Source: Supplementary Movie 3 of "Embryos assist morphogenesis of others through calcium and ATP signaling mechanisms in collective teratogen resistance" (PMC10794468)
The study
The authors raise Xenopus laevis embryos in groups of different sizes, expose them to agents that disturb development, and ask whether group size matters. In a separate assay they injure one embryo mechanically and image calcium.

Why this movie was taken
It is the group version of the injury assay, which was mostly done on pairs. Ten embryos lie together in one field and one is injured with a pulled glass needle. Embryos in this assay were at stage 10–12 in 0.1x MMR medium and carried injected mRNA for the calcium reporter GCAMP6S (greyscale, brighter when calcium is higher). No drug is mentioned for this movie. The supplement does not say which embryo was injured; the central one is likely, from the description of a similar group in Movie 1, but this is not certain. Whether 00:00 is the moment of injury is not stated. The printed clock runs 00:00 to 09:46 (min:s), about 2 s per frame. Scale bar 1 mm.

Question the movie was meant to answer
What does calcium activity look like, over time, in each embryo of a group in which one has been injured?

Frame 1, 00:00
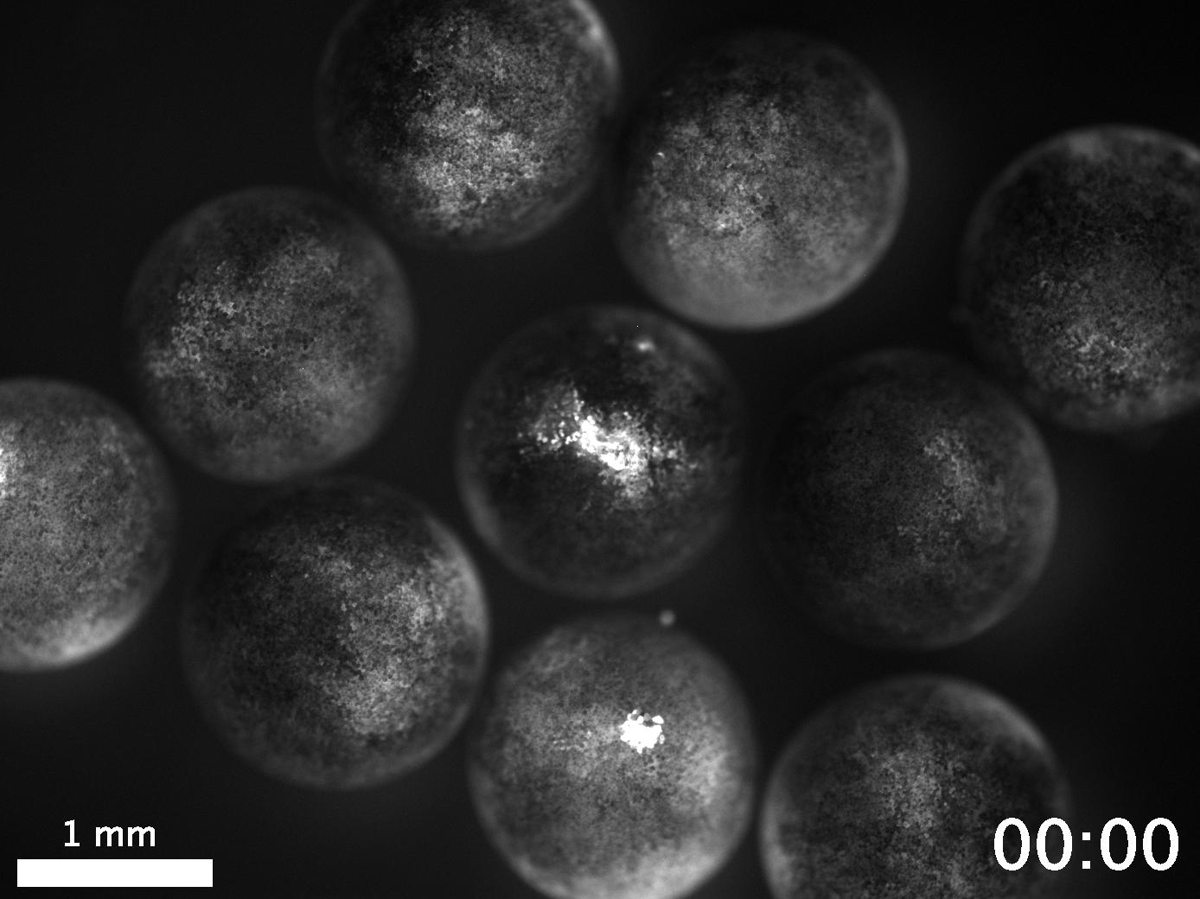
Each embryo is a gastrula about 1.5 mm across, its surface an epithelium of ectodermal cells joined by tight and gap junctions. These cells keep cytosolic calcium low by pumping it out or into the endoplasmic reticulum. In other work on Xenopus gastrulae, wounding sends a wave of raised calcium through neighbouring cells, accompanied by a wave of apical F-actin (PMC10918254). Between embryos there are no shared junctions, so a signal to a neighbour would have to cross the medium, perhaps as released ATP, or pass mechanically where embryos touch. The experiment asks whether the uninjured embryos respond.

Calcium activity already looks uneven. The central embryo has an irregular band of very bright cells that grades into scattered cells on an otherwise dim surface, which would fit a wave already leaving a wound, though no tear or needle can be made out. However, the embryo just below it holds a compact, sharply bounded cluster about 0.2 mm across. In the companion recording of one injured embryo the wound is a compact, saturated spot about 0.3 mm across, so this cluster could mark damage too. One embryo at the field's edge shows a bright patch; the rest are only mottled. GCAMP6S brightness also depends on how much mRNA each cell inherited, so one frame cannot separate high calcium from high expression. Change over time can.

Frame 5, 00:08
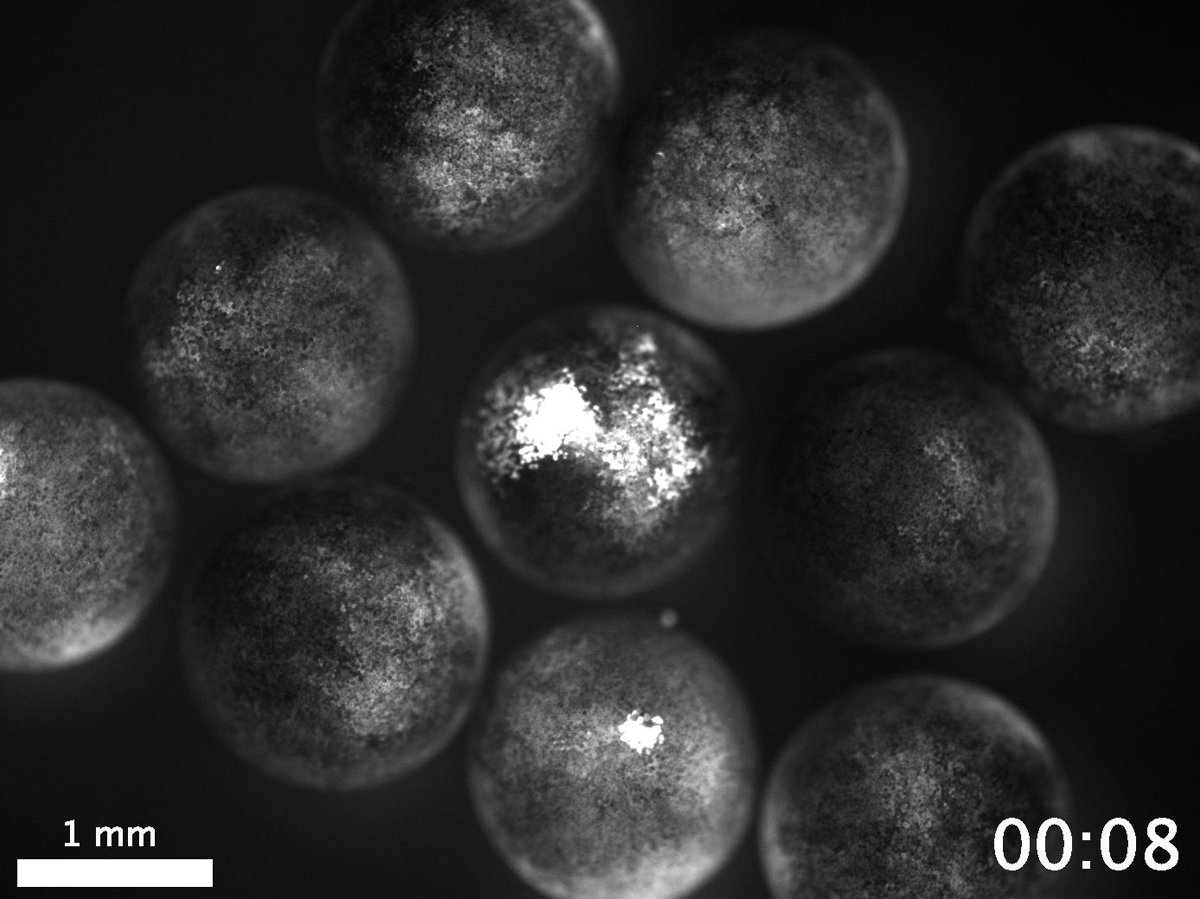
The ectoderm of the central embryo is passing a calcium rise from cell to cell, which strongly supports this embryo as the injured one. From the original band, cells brighten outward to both sides and then toward the upper rim; the leading edge gains roughly 0.2–0.3 mm in 8 s, or about 30 µm/s. Calcium or IP3 diffusing passively from a wound would take far longer, so each cell is probably regenerating the signal by releasing calcium from its endoplasmic reticulum, triggered by IP3 through gap junctions or by ATP outside the cells.

The spread is uneven: one lobe saturates the reporter, the other has a ragged front of scattered bright cells, and cells below the band stay dim. They may hold little GCAMP6S or may not respond.

The neighbours show no matching rise, apart from one cell-sized speck in the embryo to the upper left. The cluster in the embryo below is unchanged, favouring high expression or already damaged cells over a spreading response.

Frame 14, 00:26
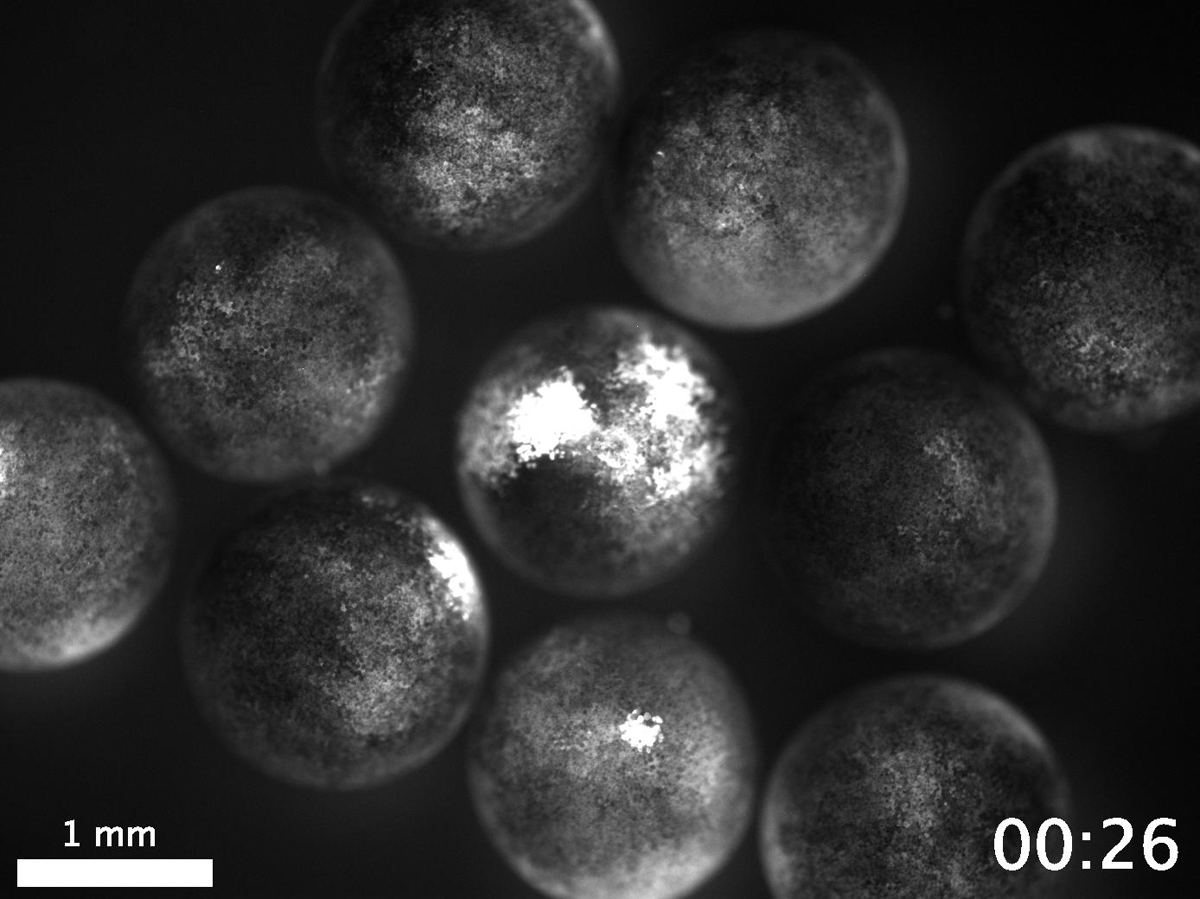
Two neighbouring embryos have now raised calcium too. The lower-left gastrula, dim at 00:08, lights up cells on the flank facing the central embryo. The first cells brighten at about 00:14–00:16, and by 00:26 a saturated patch runs about 0.5 mm along that flank. The upper-left gastrula follows at about 00:20, more weakly, on the part of its rim that faces both of them. Late onset and growth argue against uneven GCAMP6S expression and fit a signal received from outside. The lower-left surface lies roughly 0.1–0.15 mm from the central one, the upper-left about 0.3 mm. A small molecule such as ATP could diffuse across the narrower gap in tens of seconds, but not from the presumed wound, over 0.5 mm away. Release from cells nearer the rim, where the central wave has just arrived, or stirring by the needle, is more plausible; direct mechanical disturbance or relay by the lower-left embryo remains possible.

In the central embryo, the right-hand lobe fills in toward the rim, more slowly than before, while the lower cells stay dim. The other neighbours do not visibly respond, and the cluster below remains nearly unchanged.

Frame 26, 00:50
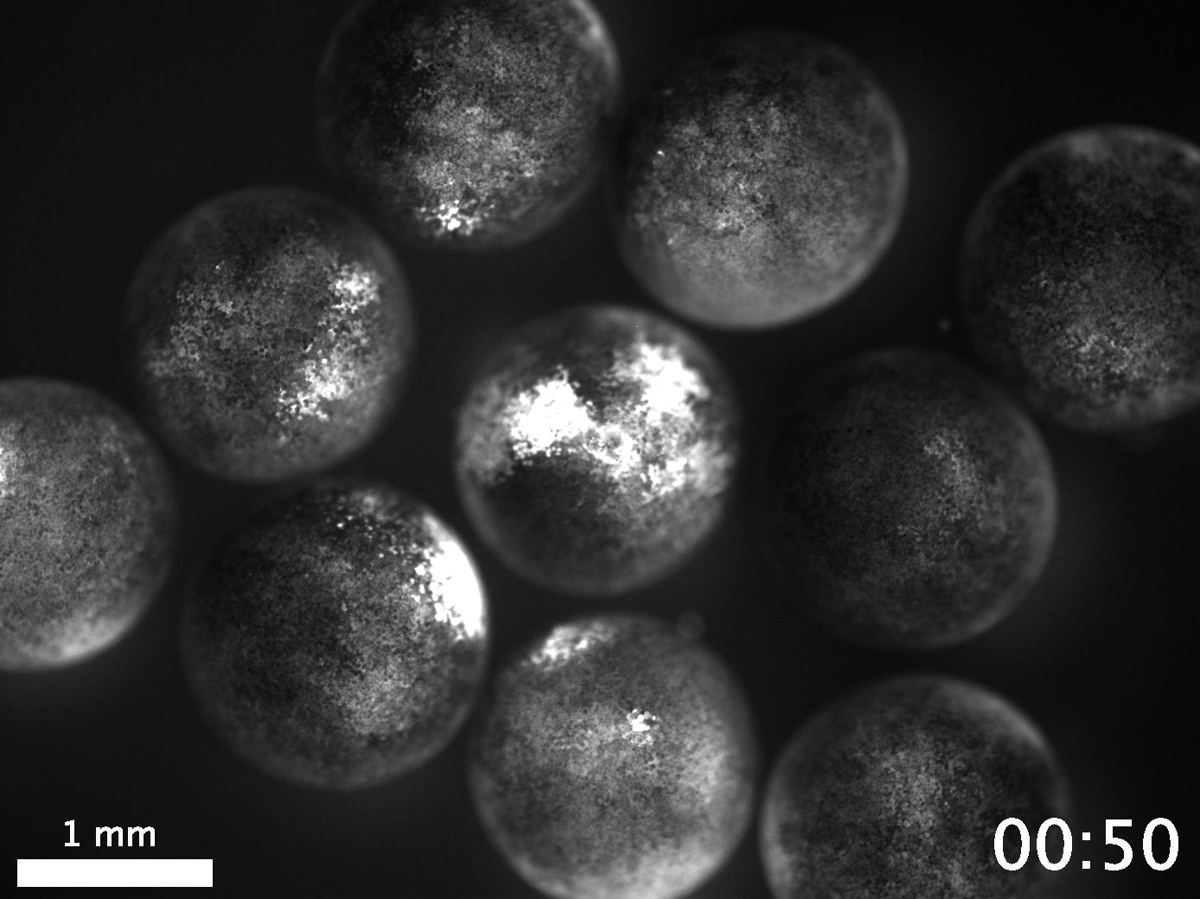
The calcium response is spreading to two more neighbours, again on the side facing the central embryo, so a signal is probably reaching them through the medium. The embryo below switches on cells at about 00:30–00:34 and the top one at about 00:42. In the upper-left gastrula activity sweeps from the facing rim inward by about 0.3 mm between 00:24 and 00:50, or at least 10 µm/s, first as scattered points along roughly 0.6 mm of tissue that then fill in. A diffuse stimulus such as ATP would light scattered cells along a broad front more readily than spread from one starting cell would. The lower-left patch also widens, with isolated bright cells beyond its edge.

Distance alone does not explain the pattern: the right and upper-right embryos lie about as close as the lower-left one yet show no clear response, while the more distant upper-left and top ones do. The order runs from the lower-left embryo round past the upper-left to the top, which could reflect directional flow, a one-sided source or relay by responding neighbours; weak reporter expression could hide others.

The compact cluster below shrinks from about 0.2 to 0.12 mm and dims, so fixed high expression cannot explain all of it; part of it was probably a calcium rise that is now decaying, or reporter leaking from damaged cells. Central calcium stays high but no longer expands much.

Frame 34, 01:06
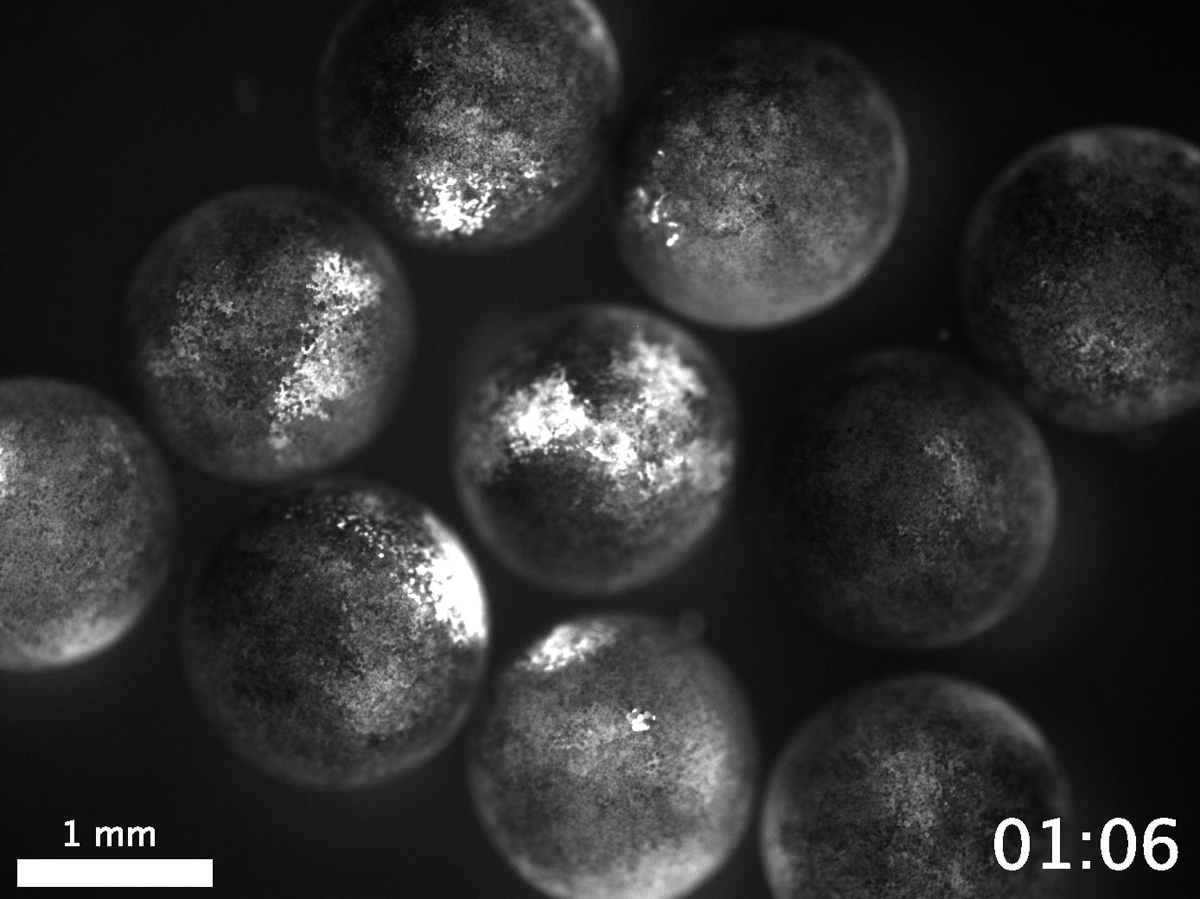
The calcium response is still recruiting neighbours while the presumed source begins to recover. The upper-right gastrula, previously without a clear response, brightens faintly at one rim from about 00:46 and switches on distinct single cells from about 00:52; by 01:06 they form a sparse string roughly 0.3 mm long. These cells face the open medium between the top, upper-left and central embryos, while the flank nearest the central embryo stays dim. That weakens a simple distance rule and fits a diffusible signal pooling or drifting in that space, or being relayed by the top embryo, whose active patch has just expanded. Patchy competence to respond could also explain it.

The top embryo recruits cells inward from its facing rim, and the upper-left band fills in, while the lower-left patch stays saturated. The right embryo remains silent.

In the central embryo both lobes dim without spreading, so its cells are probably pumping calcium back into stores and out of the cytosol faster than it enters. Continued activation next door suggests the intercellular signal outlasts the peak at its source.

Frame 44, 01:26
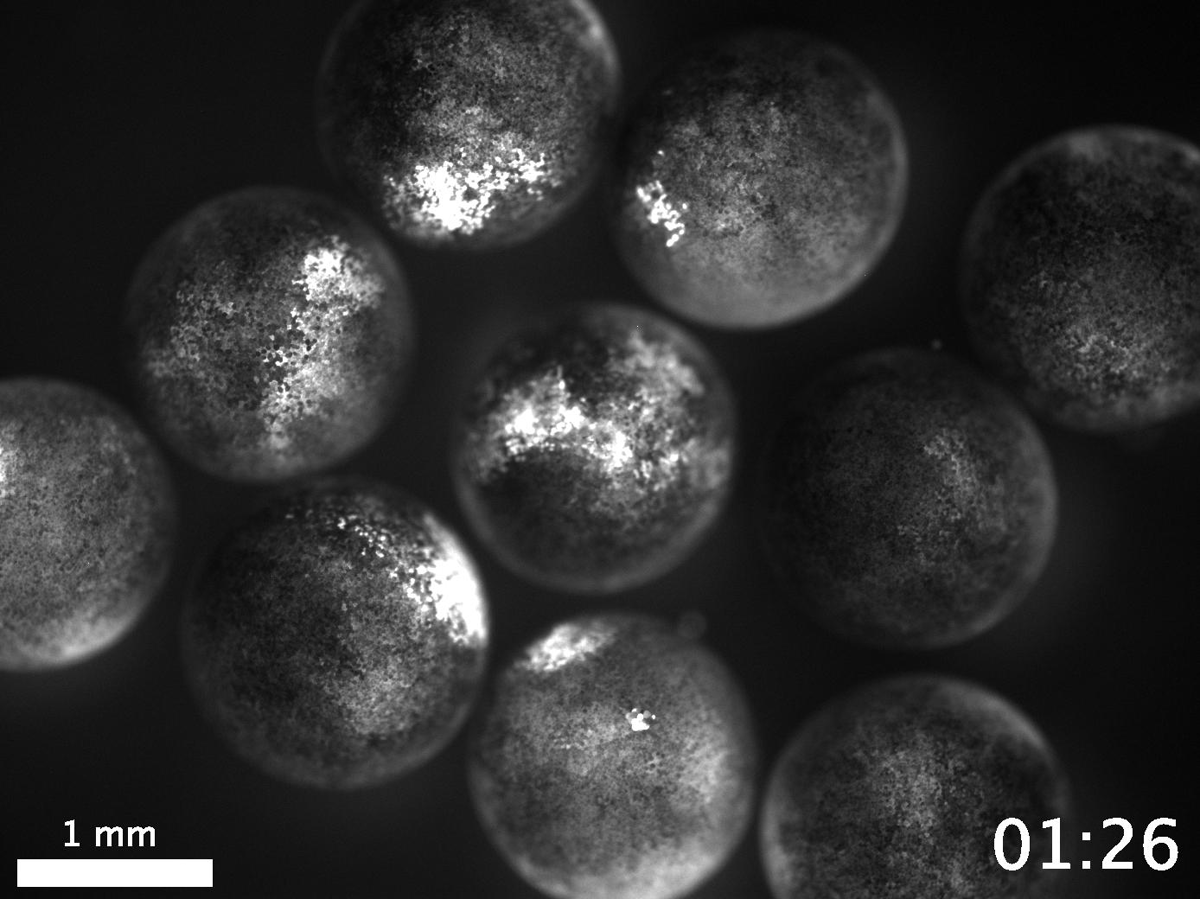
The responding embryos are now at different stages of the same calcium cycle, with the later ones still recruiting cells while the earlier ones recover. In the top gastrula, cells fill in between scattered responders until the active patch spans about 0.8 mm of the facing side. In the upper-right one, the sparse string thickens into a small cluster. This growth adds cells beside active ones, at most a few µm/s, far slower than the first central spread. Local relay through gap junctions could produce it, but so could a weak, lingering extracellular stimulus reaching less sensitive cells.

In the upper-left gastrula, cells on the side toward the central embryo dim while those along the far edge of the band stay bright or switch on. Calcium clearance therefore probably follows the order of activation. The central lobes keep fading, and the lower-left patch loses some of its saturated area.

The right embryo and the outer ones remain silent, so recruitment has not extended beyond the five neighbours already responding.

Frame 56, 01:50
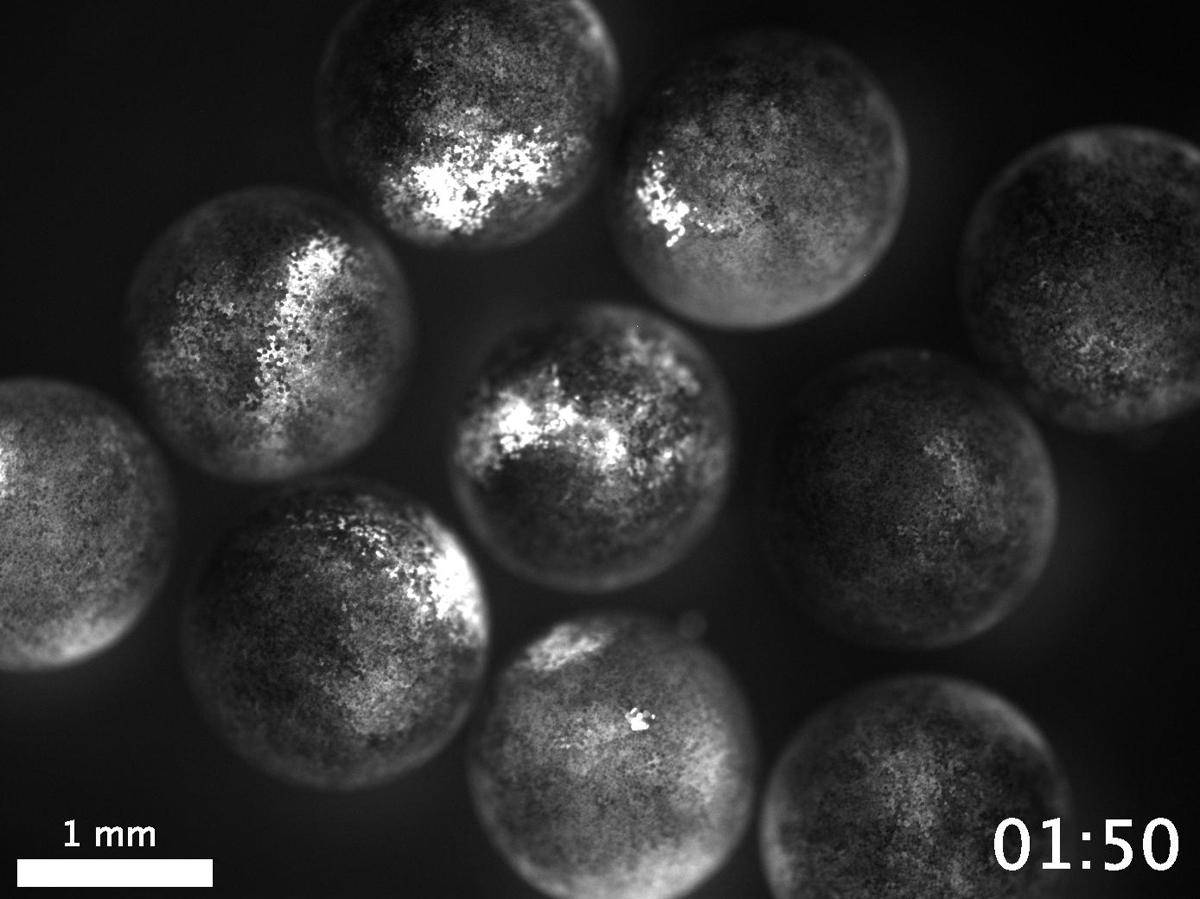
Calcium in the upper-left gastrula now behaves like a slow travelling pulse. Its active band narrows and shifts away from the central embryo, as cells along the far edge switch on while those behind dim. The band moves roughly 0.1 mm in 24 s, or about 4 µm/s, slower than when it left the rim. Cells nearest the presumed source should still receive the strongest extracellular stimulus, so their dimming suggests that they clear calcium and perhaps desensitize their receptors. Relay between cells or a spreading ligand could drive the front.

The top gastrula keeps filling gaps in its patch without much recovery, and the upper-right one adds a short trail of cells inward from its cluster. The facing patch of the embryo below begins to fade, and the lower-left patch loses some saturation.

In the central embryo the right-hand lobe dims further, but the lobe toward the upper-left neighbour stops falling by about 01:30, and cells at its outer edge are slowly brightening again, so release there may be resuming. The original band stays bright, consistent with continuing calcium entry at a wound or with higher reporter expression. The right and outer embryos remain silent.

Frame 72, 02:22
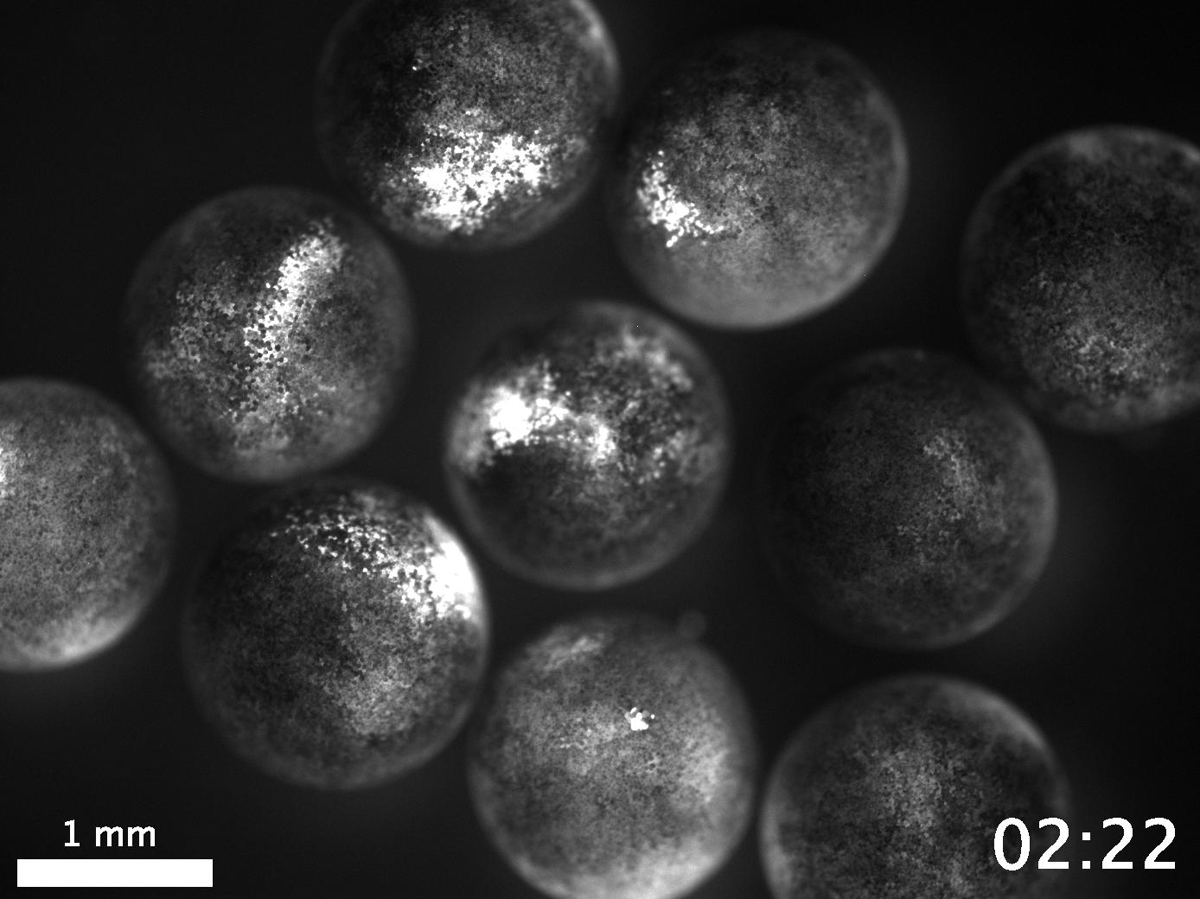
Calcium is beginning a second rise on the side of the group where the first responses appeared. In the central embryo the lobe nearest the upper-left neighbour, which had dimmed, brightens again while the other end of the original band keeps fading. In the lower-left gastrula scattered cells along the inner edge of the response brighten and thicken into a broad speckled band, and the flank facing the central embryo, which had been losing saturation until about 02:00, regains some. Renewed stimulation from outside could explain both, as could slow clearance with local relay; the scattered recruits fit uneven cell sensitivity to a ligand as well as gap-junction coupling.

The upper-left pulse is slowing, since its band moves inward only slightly and starts to dim at its upper end, but a few cells behind it, low on the side facing the central embryo, begin to brighten again. In the top gastrula, cells near the facing rim begin to recover as a few farther in switch on, and the upper-right trail fills in. The facing patch of the embryo below is fading, but its compact cluster persists, so that cluster probably has a separate cause.

Local calcium entry could sustain the central rise, though contraction crowding reporter-rich cells is possible. The right and outer embryos remain silent.

